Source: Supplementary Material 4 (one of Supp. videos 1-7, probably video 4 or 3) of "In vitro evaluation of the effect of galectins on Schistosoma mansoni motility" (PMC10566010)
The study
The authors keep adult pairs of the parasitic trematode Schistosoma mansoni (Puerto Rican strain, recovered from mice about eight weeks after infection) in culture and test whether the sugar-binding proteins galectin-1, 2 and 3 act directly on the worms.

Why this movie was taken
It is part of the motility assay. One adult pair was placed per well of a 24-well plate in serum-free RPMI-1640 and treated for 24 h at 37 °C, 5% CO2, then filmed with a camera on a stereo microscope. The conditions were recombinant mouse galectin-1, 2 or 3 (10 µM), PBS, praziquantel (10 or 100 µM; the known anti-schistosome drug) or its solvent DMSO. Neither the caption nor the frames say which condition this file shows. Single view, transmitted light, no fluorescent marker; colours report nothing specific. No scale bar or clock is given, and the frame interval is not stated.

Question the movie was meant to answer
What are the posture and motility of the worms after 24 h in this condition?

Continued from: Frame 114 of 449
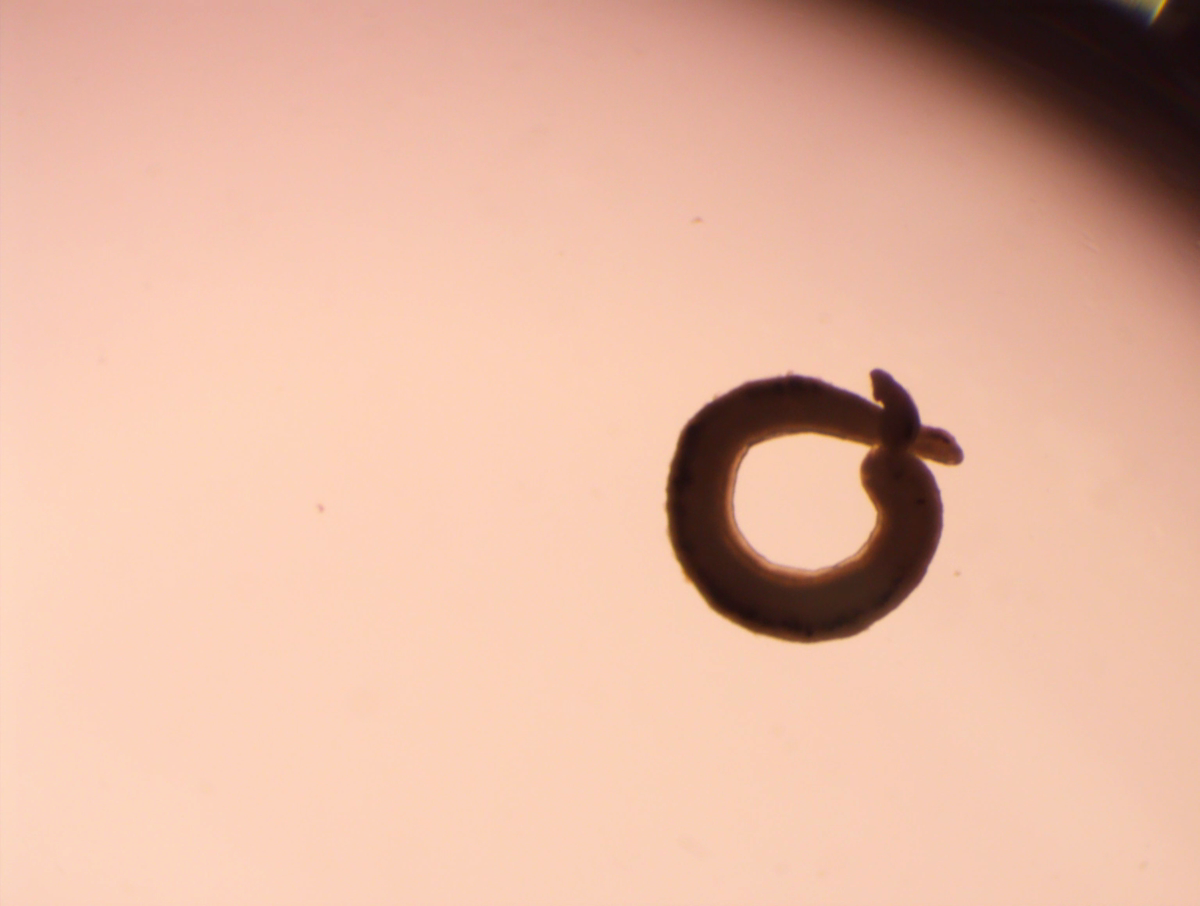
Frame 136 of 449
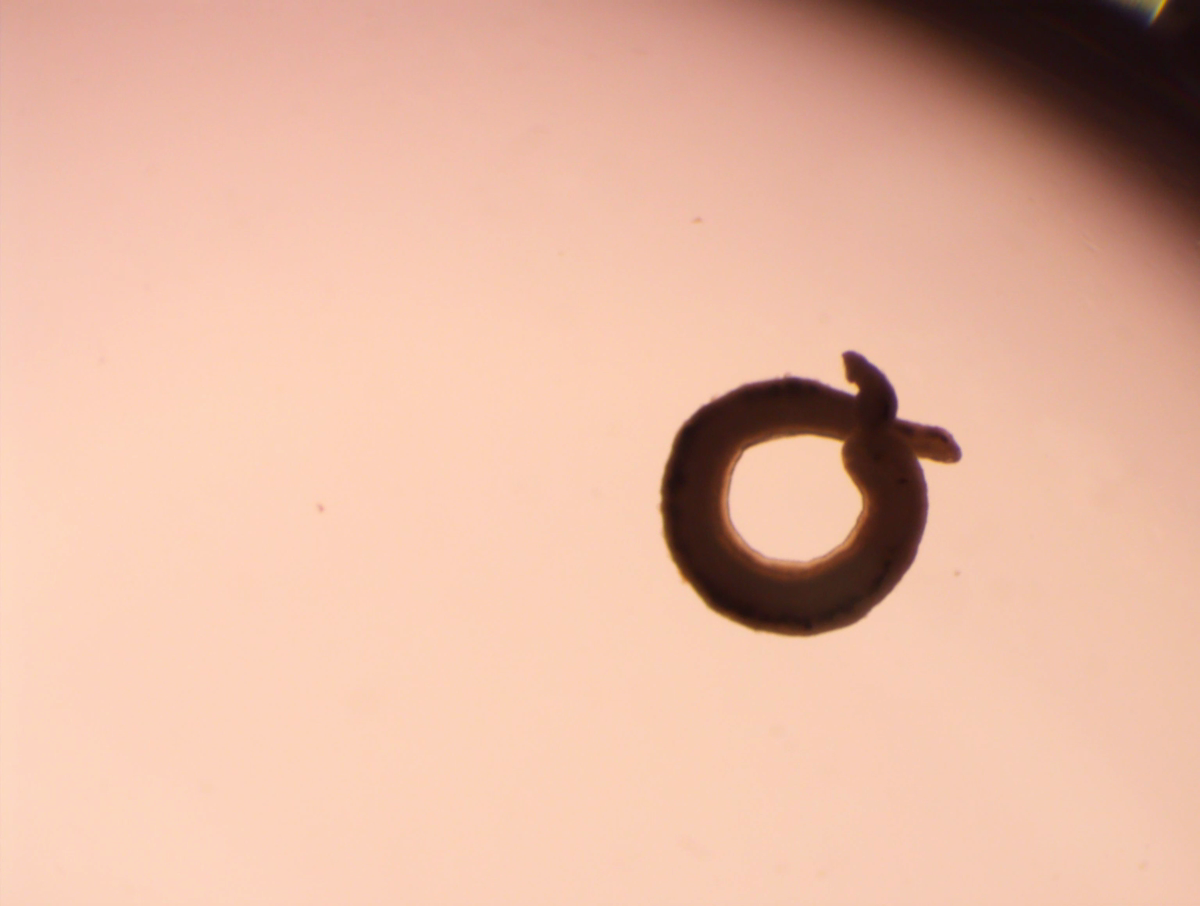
The worm keeps coiling at an even, slow pace, and more of the body now takes part. The lobed end slides further across the smooth arm, exposing more of the slender tip, while the shoulder, the flank behind it and the lower arc all shift inward, and the enclosed space shrinks by roughly a tenth in height. The opposite arc, until now the anchor, drifts slightly outward, so some of the movement may be the whole ring shifting or rotating as it curls. Body width stays nearly the same, so longitudinal muscle is probably shortening along the concave side more than the whole body is contracting.

The lobed end keeps its hooked shape, and its notch lies on the concave side. If that side is ventral, this fits a narrow male forebody with an oral sucker, and the bulge behind it may be where the canal folds begin; neither is resolved. The ends still slip freely, and without relaxation, voluntary flexion and slow contracture remain open.

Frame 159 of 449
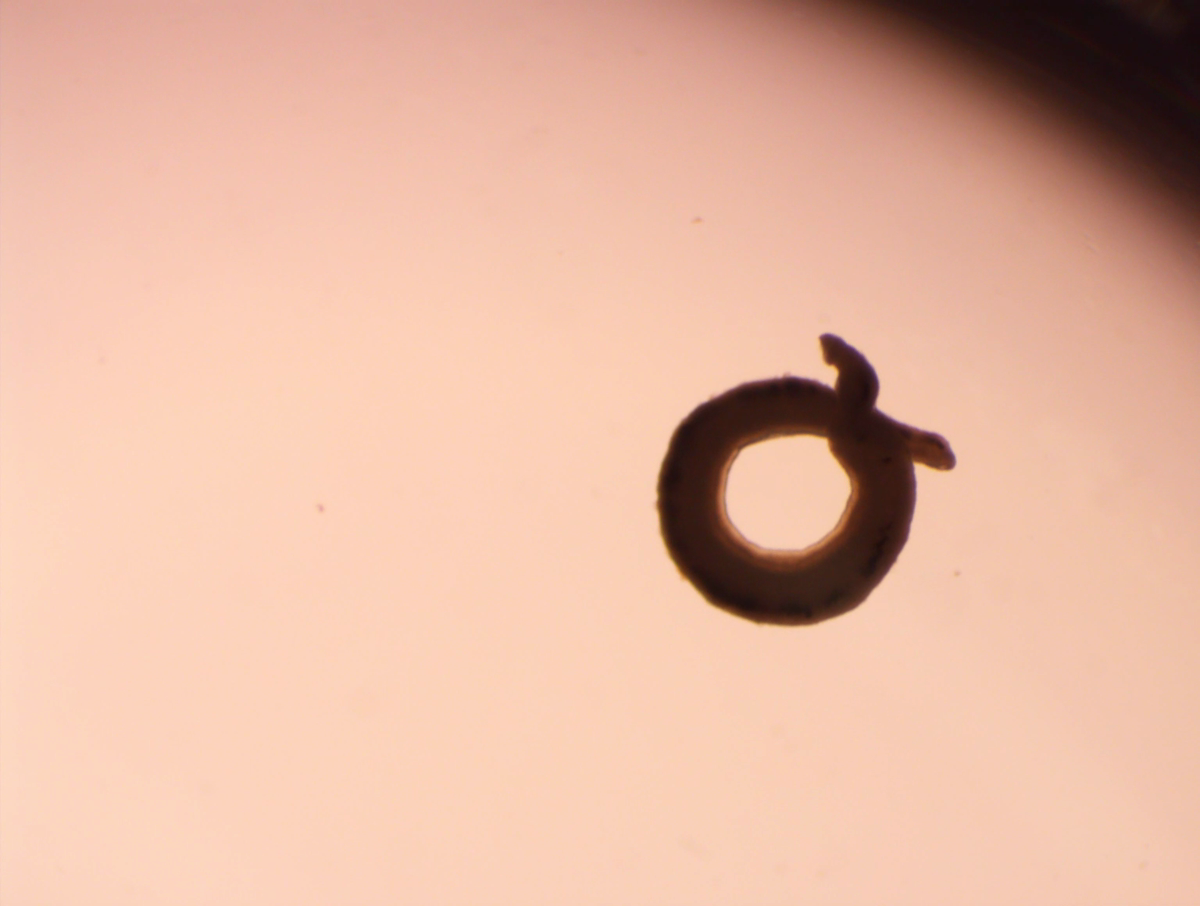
The worm tightens its coil past a full turn at a slow, roughly even pace, with no sign of relaxation. The lower arc and the flank behind the lobed end move inward together, and the enclosed space shrinks by somewhat under a tenth in each direction. Body thickness hardly changes, so this still looks like bending, probably by concave-side longitudinal muscle, with little whole-body shortening.

The broad shoulder is now starting to cross the smooth arm. Its bulge projects less into the ring, and more of the hooked lobed end extends beyond the arm. The hook keeps its shape, so it is still mostly carried. The smooth tip dips slightly inward, perhaps through its own weak flexion or as part of the slight shift of the whole ring.

Such sustained, one-directional curling, without a travelling wave or alternating bends, makes vigorous motility look less likely in this stretch. It is compatible with slow tonic contraction, but a prolonged voluntary coil remains possible and the treatment is still unknown.

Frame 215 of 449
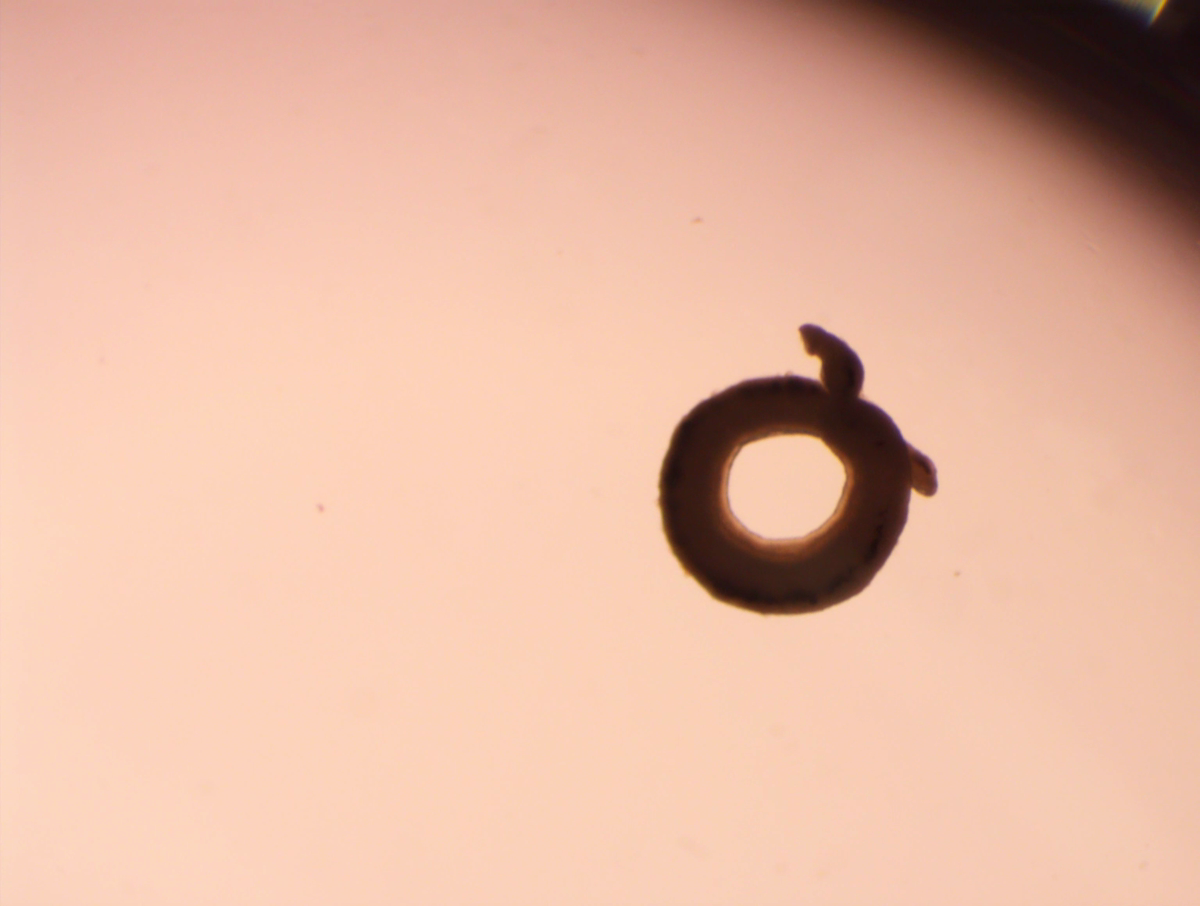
The worm's coiling slows to a standstill, and the smooth end becomes its most active part. Early on, the lobed hook still slides a little further around and the lower arc lifts slightly, but both then stop advancing. The smooth tip keeps turning down toward the concave side for longer and settles close against the outside of the ring at about frame 205. Because the far arc barely shifts, this is probably local flexion of the smooth end rather than rotation of the whole ring, which favours the first of the two explanations in the previous note. Part of its apparent shortening comes from the shoulder covering it. In the last frames of the interval the tip starts to lift off again, and the hook begins to creep back, so the tightest posture is held only briefly.

The enclosed space ends only about a tenth shorter and body thickness is almost unchanged, so the worm bends with little whole-body shortening. Sustained tone could hold the coil, but so could mechanical resistance from the thick, overlapping body. The small lift of the tip hints that the muscle is beginning to relax, which leans toward a passing coil over a fixed contracture, without settling it.

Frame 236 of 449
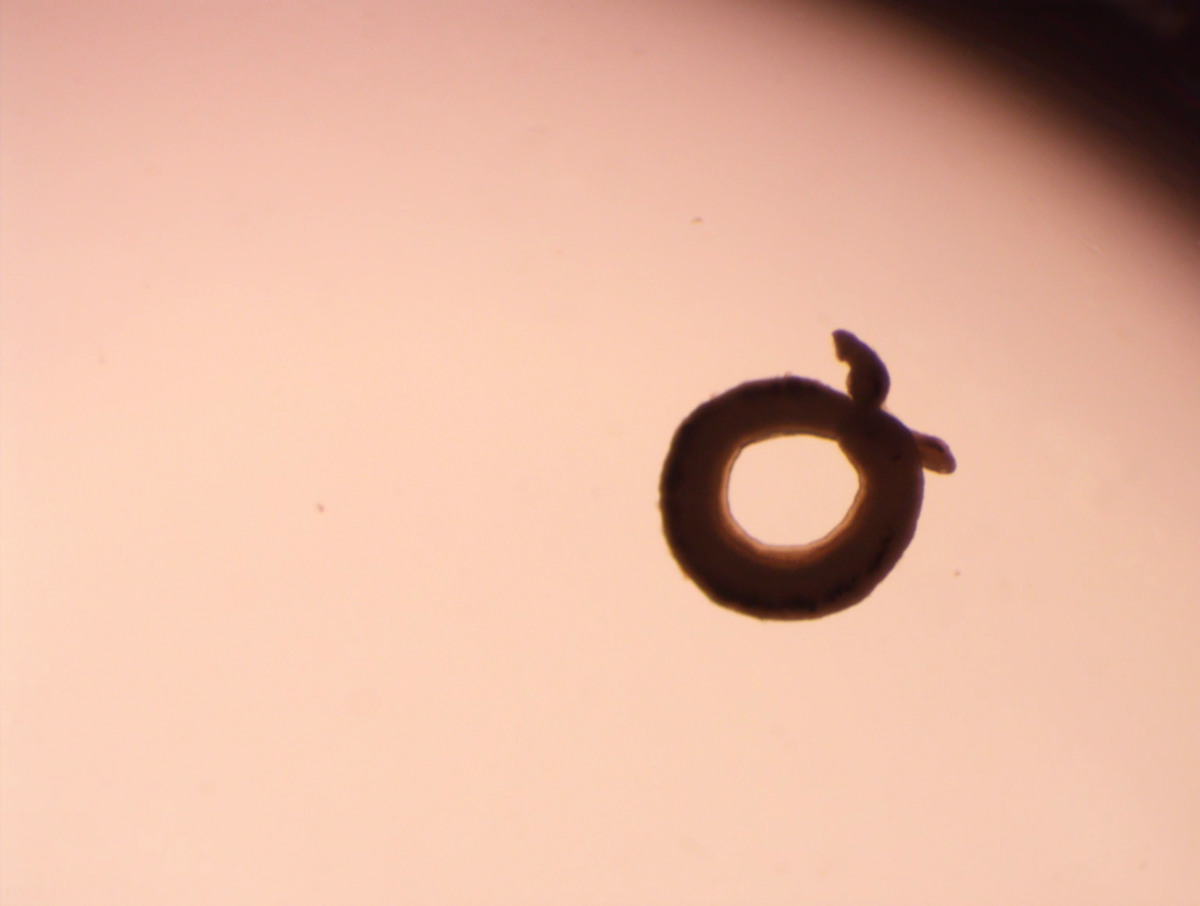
The worm has begun to uncoil, the first clear reversal in this movie. The lobed hook retreats across the smooth arm, slowly at first and then a little faster, while the smooth tip lifts off the outside of the ring and points outward again. The enclosed space widens by about a tenth and lengthens slightly, as the lower arc and the flank behind the hook move outward while the far arc stays anchored.

Concave-side longitudinal muscle is probably giving up some of its tone. The bent body wall may then recoil elastically, or muscle on the convex side may pull it open; the slow, smooth motion does not separate these. The hook keeps its shape, so it is still carried by the body behind it.

This release argues against a fixed, irreversible contracture and favours a slow coil-and-relax cycle, although tone that waxes and wanes in a partly contracted worm remains possible. The ends still overlap, and the treatment stays unidentified.

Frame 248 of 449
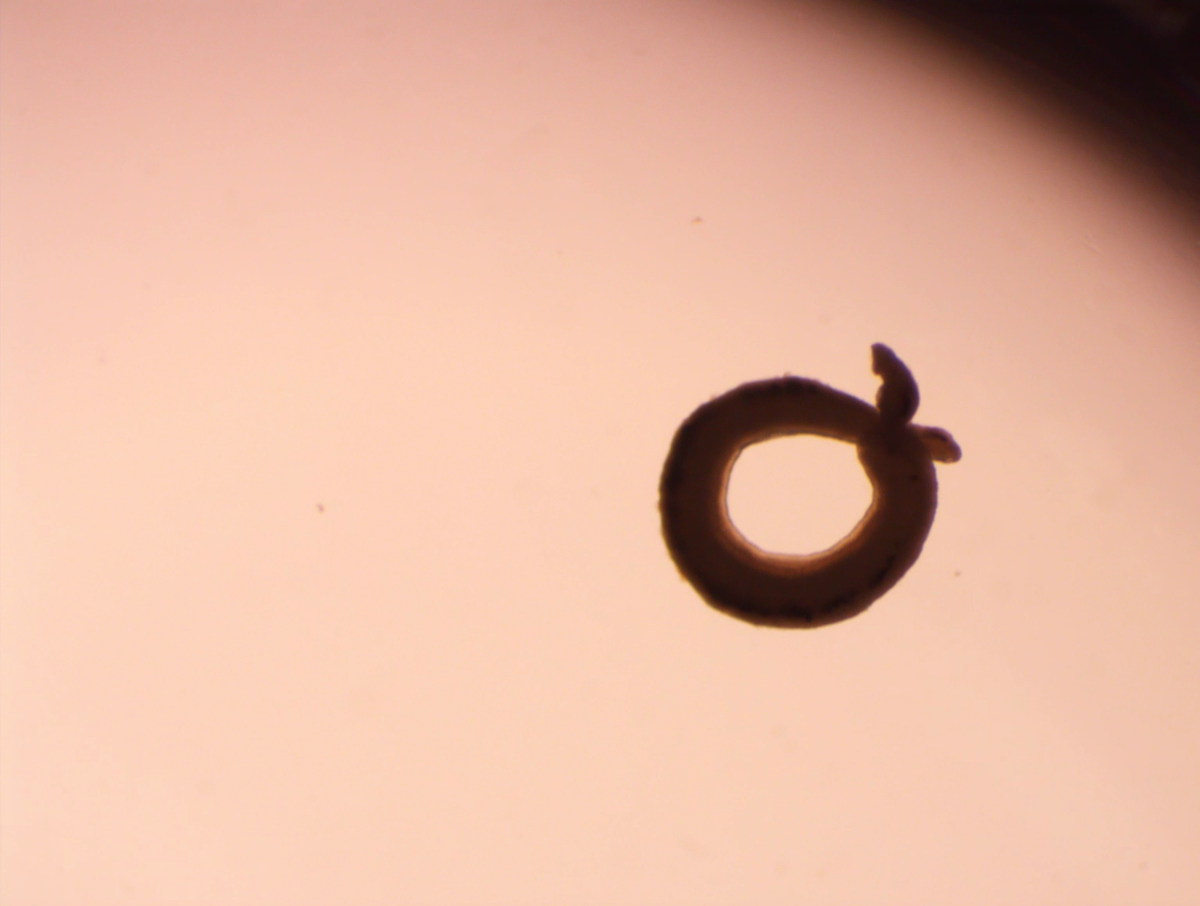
The worm keeps uncoiling and gathers speed: the enclosed space opens more than twice as fast as in the previous interval, so the release was not a brief flicker of muscle tone. The lobed hook slides back across the smooth arm with its shape and notch unchanged. The flank behind it moves outward and the lower arc sinks slightly, while the far arc stays anchored. The enclosed space grows by about a tenth in width and slightly less in height. The same stretch of body that bent to close the coil is thus opening it, probably as its concave-side longitudinal muscle relaxes or convex-side muscle pulls.

The smooth tip lifts a little further, a small extension that accompanies the opening. Body thickness hardly changes, so straightening still dominates over whole-body lengthening. The ends separate without visible snagging, which again argues against a sucker grip. This sustained release further weakens the fixed-contracture reading, but the movement remains slow, and it does not identify the treatment.

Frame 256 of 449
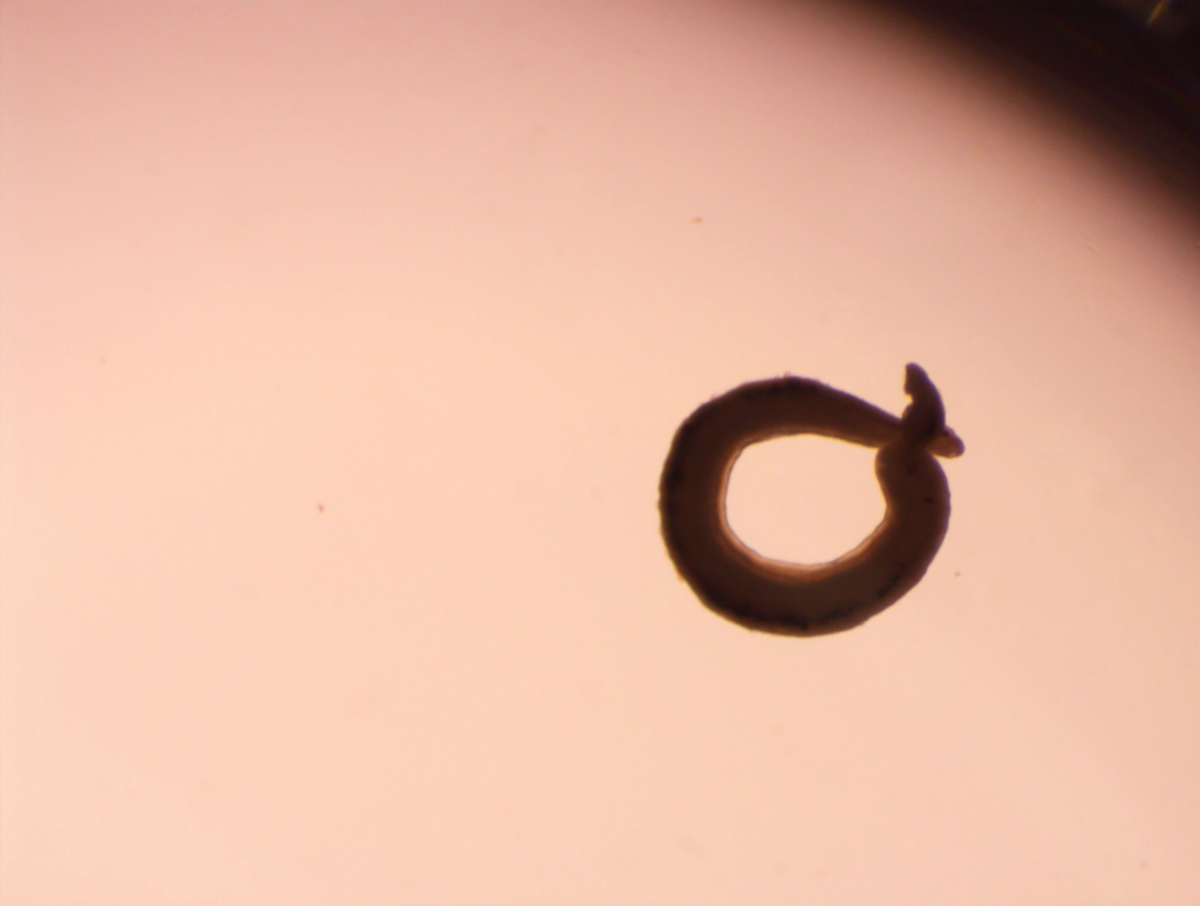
The worm is uncoiling faster: the enclosed space widens by another tenth in fewer frames than the previous interval needed, and lengthens a little. The motion is smooth, with no pause or re-tightening. The flank behind the hook and the lower arc move outward together, thinning by only a few per cent, while the far arc stays put, so the body is still opening mainly by unbending. Continued loss of concave-side muscle tone would do this, perhaps with growing pull from the convex side. Less overlap between the arms might also reduce drag, which would fit the speed-up without any change in neural drive.

The smooth tip barely moves; less of it shows because the hook is sliding back over it. The shoulder clears the smooth arm, and its inward bulge stands out again, so the worm is retracing its closing path. The bulge therefore looks like a persistent feature of this region, either anatomy or sustained local contraction. Reversible bending is now well supported, but how much motility is normal here remains unknown.

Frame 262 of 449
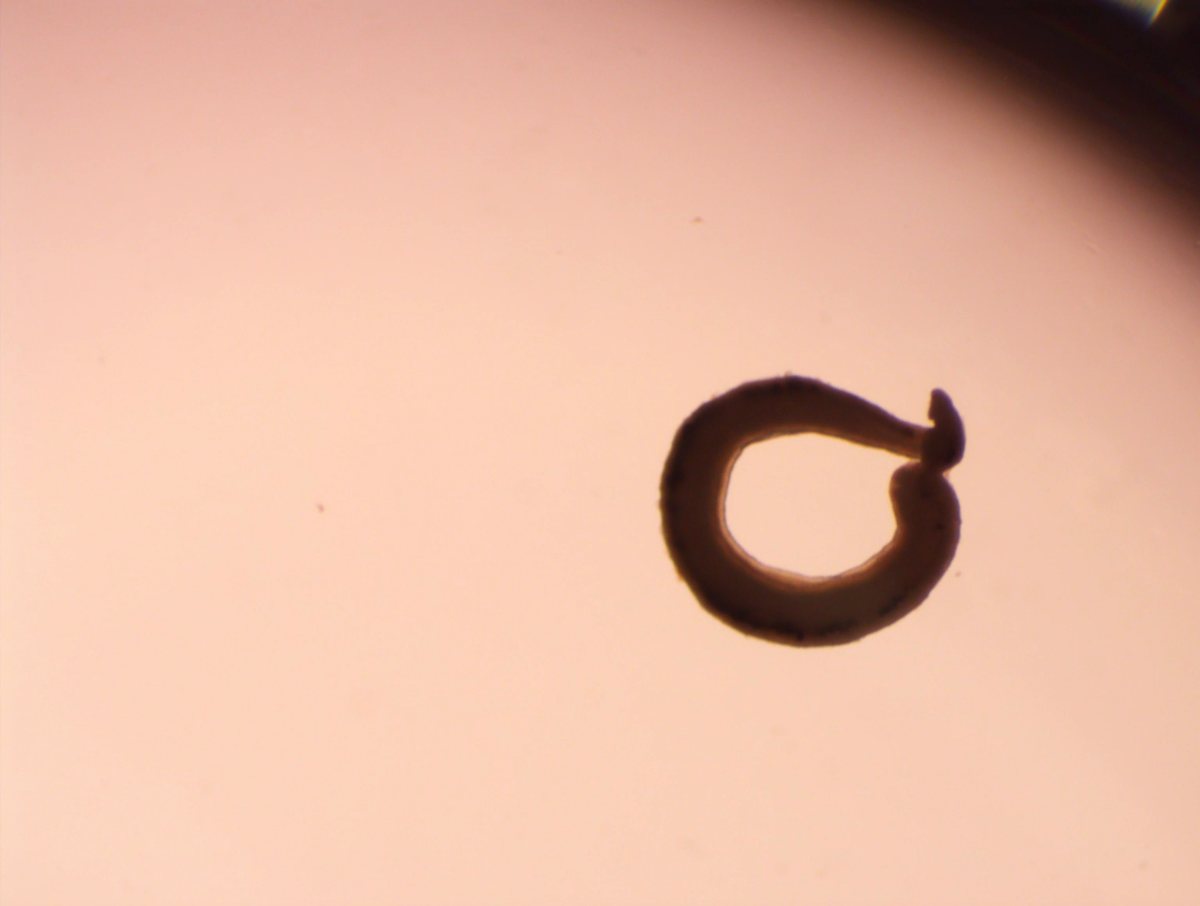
The worm makes the fastest opening of the movie so far and has nearly undone the crossing of its ends. The flank behind the hook moves outward and the lower arc sinks, at a fairly even rate within this interval, while the far arc and most of the smooth arm stay put. The enclosed space lengthens by about a tenth and widens less, with body thickness almost constant. Loss of concave-side longitudinal muscle tone, with or without pull from the convex side, still explains this best.

The lobed end slides back over the smooth tip until the tip no longer shows beyond it. Because the smooth arm hardly moves, the tip is probably covered and not retracted, mirroring the closing stroke. The shoulder has cleared the smooth arm, exposing a narrow neck between it and the hook. This waist persists although the bend has relaxed, and other worms in the study show one in the same place, so it is very probably the male forebody ahead of the canal folds, though a lasting local contraction could deepen it. Nothing shows gripping, and the treatment remains unknown.

